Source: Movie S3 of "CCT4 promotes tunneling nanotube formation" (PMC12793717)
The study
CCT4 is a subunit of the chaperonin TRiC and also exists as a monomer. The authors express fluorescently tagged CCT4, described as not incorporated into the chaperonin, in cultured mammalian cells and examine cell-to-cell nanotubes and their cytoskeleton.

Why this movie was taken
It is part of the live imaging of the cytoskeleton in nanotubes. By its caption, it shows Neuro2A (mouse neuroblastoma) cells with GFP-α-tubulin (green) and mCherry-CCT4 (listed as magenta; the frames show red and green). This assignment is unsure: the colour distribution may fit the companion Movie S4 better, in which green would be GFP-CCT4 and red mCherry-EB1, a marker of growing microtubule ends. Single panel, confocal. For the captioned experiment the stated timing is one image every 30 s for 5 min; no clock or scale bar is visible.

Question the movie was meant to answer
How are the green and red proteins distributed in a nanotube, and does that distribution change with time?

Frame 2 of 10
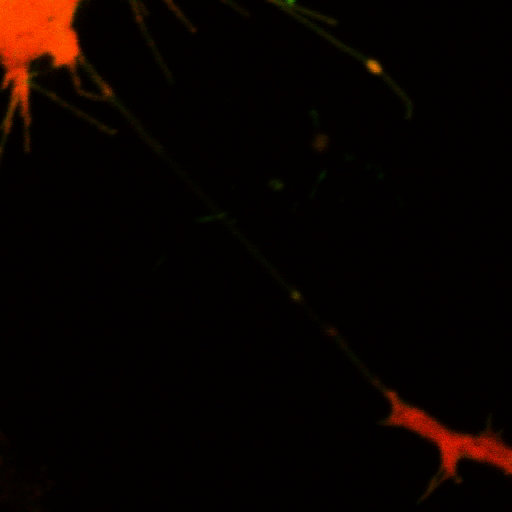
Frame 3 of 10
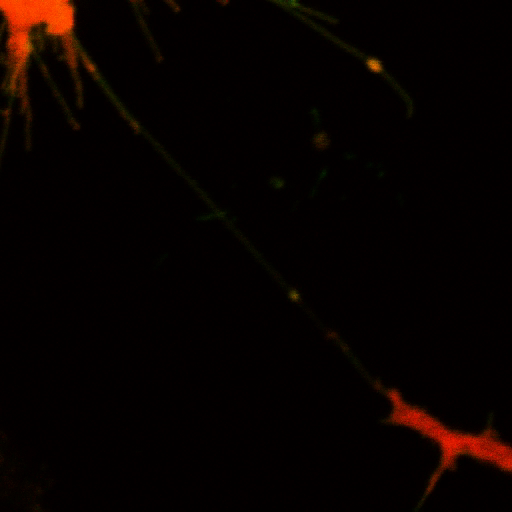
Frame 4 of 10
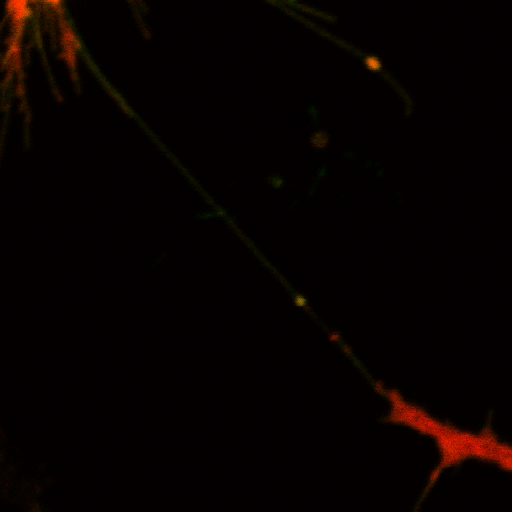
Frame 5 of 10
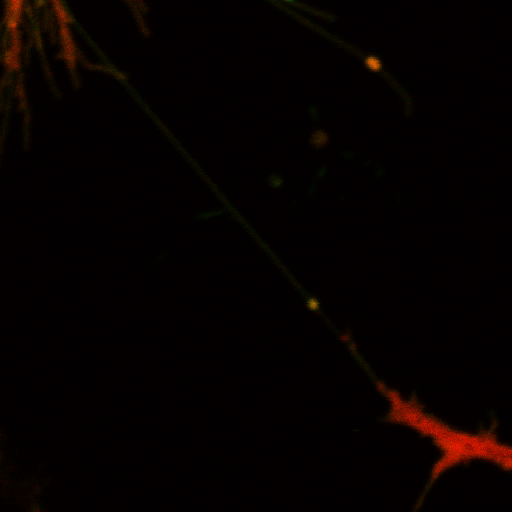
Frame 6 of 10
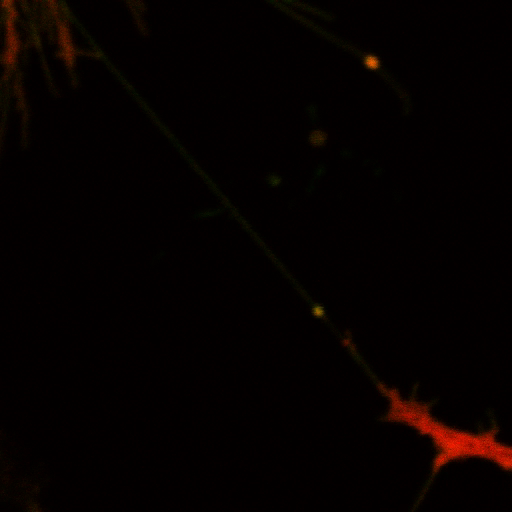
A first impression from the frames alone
Two packets on one thread move the same way at different speeds and bunch up short of the neighbour. Seen: after a pause at frame 3, the mixed swelling advances toward the neighbour in every later frame without reversing. The mCherry spot ahead moves less per frame, so the gap closes until they form a cluster. The large cell's side is still during frames 8-10, and the substrate fragments and stationary bead show no matching drift. Inference: a rigid thread being reeled in would move both equally, so this needs independent transport, a membrane bulge travelling toward an obstacle, a growing protrusion tip, or local shortening between the two. The movement is also opposite to the large cell's retreat. No entry into the neighbour is seen.

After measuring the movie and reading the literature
Shortening thread may carry two spots toward neighbour
On one thread between two cells, two bright spots drift toward the neighbouring cell at different speeds, roughly in proportion to their distance from it for eight of ten frames, as if that stretch of thread is shortening with the spots attached; this cause was not tested.

What could not be tested comes first: there is one thread, two good marks, and no bleach marks, membrane or actin label, z-stack or inhibitor. The cause of the movement therefore stays open.

The observation is real. On a thread between two Neuro2A cells, a bright swelling moves about 92 px toward the neighbour while a spot ahead of it moves about 54 px; their separation falls from 56 to 17 px, with one pause and no reversal. Background shift is a few pixels, in the opposite direction.

One label must change. Figure 4B shows the same field with separate channels. The neighbour is bright in GFP-tubulin, and a streak beside the thread belongs to mCherry-CCT4; in the movie the first is red and the second green. The leading spot is tubulin-rich, not mCherry-rich, and the movie is the captioned S3.

The first reader rightly said unequal speeds exclude rigid reeling. The next question is whether speed scales with distance from the neighbour. Through frame 8 it does: with one automatic threshold the ratio of the two distances stays at 1.62-1.68 in seven of seven measurable frames while both shrink to about 0.54, and the fitted convergence lies near the thread root. Weaker marks move at intermediate speeds. A side branch grows at the leading spot, hooks and folds in.

Several results weigh against. The ratio drops to about 1.5 in frames 9-10; early-frame predictions miss by up to 9.5 px; steps of the two spots correlate only 0.50; the five-point fit reaches zero beyond the root; constant independent speeds fit about as well. I favour shortening of the neighbour-side stretch with attached marks at about 50%, with overlapping processes and motor transport at about 20% each.

The paper marks both spots and says tubulin puncta move toward the neighbour. It does not mention unequal speed, convergence or shortening. Its speed is 80 nm/min in the text and 80 nm/s in the legend; I estimate 18 and 11 nm/s.

The behaviour is familiar in kind: actin in pulled axonal nanotubes retracts fastest near the tip, hardly at the base, and buckles; filopodia shorten by coiling. Nanotube cargo moves at similar speeds, so speed does not discriminate. No other movie repeats it (0 of 3). The useful point is a caution for this thread: approaching spots need not be independent transport.

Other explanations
1) Two overlapping processes (about 20%): Y is the junction or leading tip of the large cell's process following or sliding over a neighbour protrusion ending at R. For: the thread is thicker distal to R; the branch looks like a freed tip. Against: a thin Y-R link is visible in most frames. Untested: needs membrane labels of two colours.
2) Independent motor transport of two packets (about 20%; closest to the authors' reading). For: one-way; steps only weakly correlated (r 0.50); constant speeds fit about as well; about 1 um/min is in the published range for nanotube cargo. Against: the fixed distance ratio through frame 8 would be coincidence.
3) Membrane bulge sliding to an obstacle (about 8%). For: round swelling. Against: the 'obstacle' itself moves.
4) Drift, focus or display artefact (about 2%). Background shift is small and opposite; focus alters brightness, not a 40 px closing of the gap.

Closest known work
Nearest for mechanism: PMC13578904 (passages opened): actin in pulled axonal nanotubes retracts fastest near the tip, near-zero speed at the base, with local peaks drifting to the base and helical buckling. Same velocity gradient and buckling; differs in being actin in a bead- or needle-pulled tether.
Nearest for data: PMC12793717 (source, opened): same two spots, read as tubulin movement.
PMC8960877 (passages opened): filopodia and tethers bend, coil, shorten and pull; no marks on a cell-cell thread.
PMC11035862 (passages opened): mitochondria (median 1.4 um/min) and puncta (0.76, 4.86 um/min) move in nanotubes; read as cargo.
PMC6334941 (passages opened): theory of bulges around bodies in tethers.
PMC9551289 (passages opened): nanotubes elastic and under tension; no tracked marks.
PMC13237313 (passages opened): review; mentions closed double filopodial bridges.
Left as new: only the position-graded motion of tubulin/CCT4 spots on one cell-cell thread. All 10 allowed searches were used; unindexed or closed papers were not covered.

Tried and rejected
Drift: measured, small, opposite. First fiducial attempts locked on wrong spots and were discarded for a check. Automatic neck edge failed in frame 4. Rigid reeling: rejected by the closing gap. Shaft intensity as a stretching test: shaft dims more than the reference bead after frame 4 in both channels, compatible with stretching, but focus and bleaching prevent use. Repeat in S4: not found. Colour label and movie identity settled by Fig. 4B.

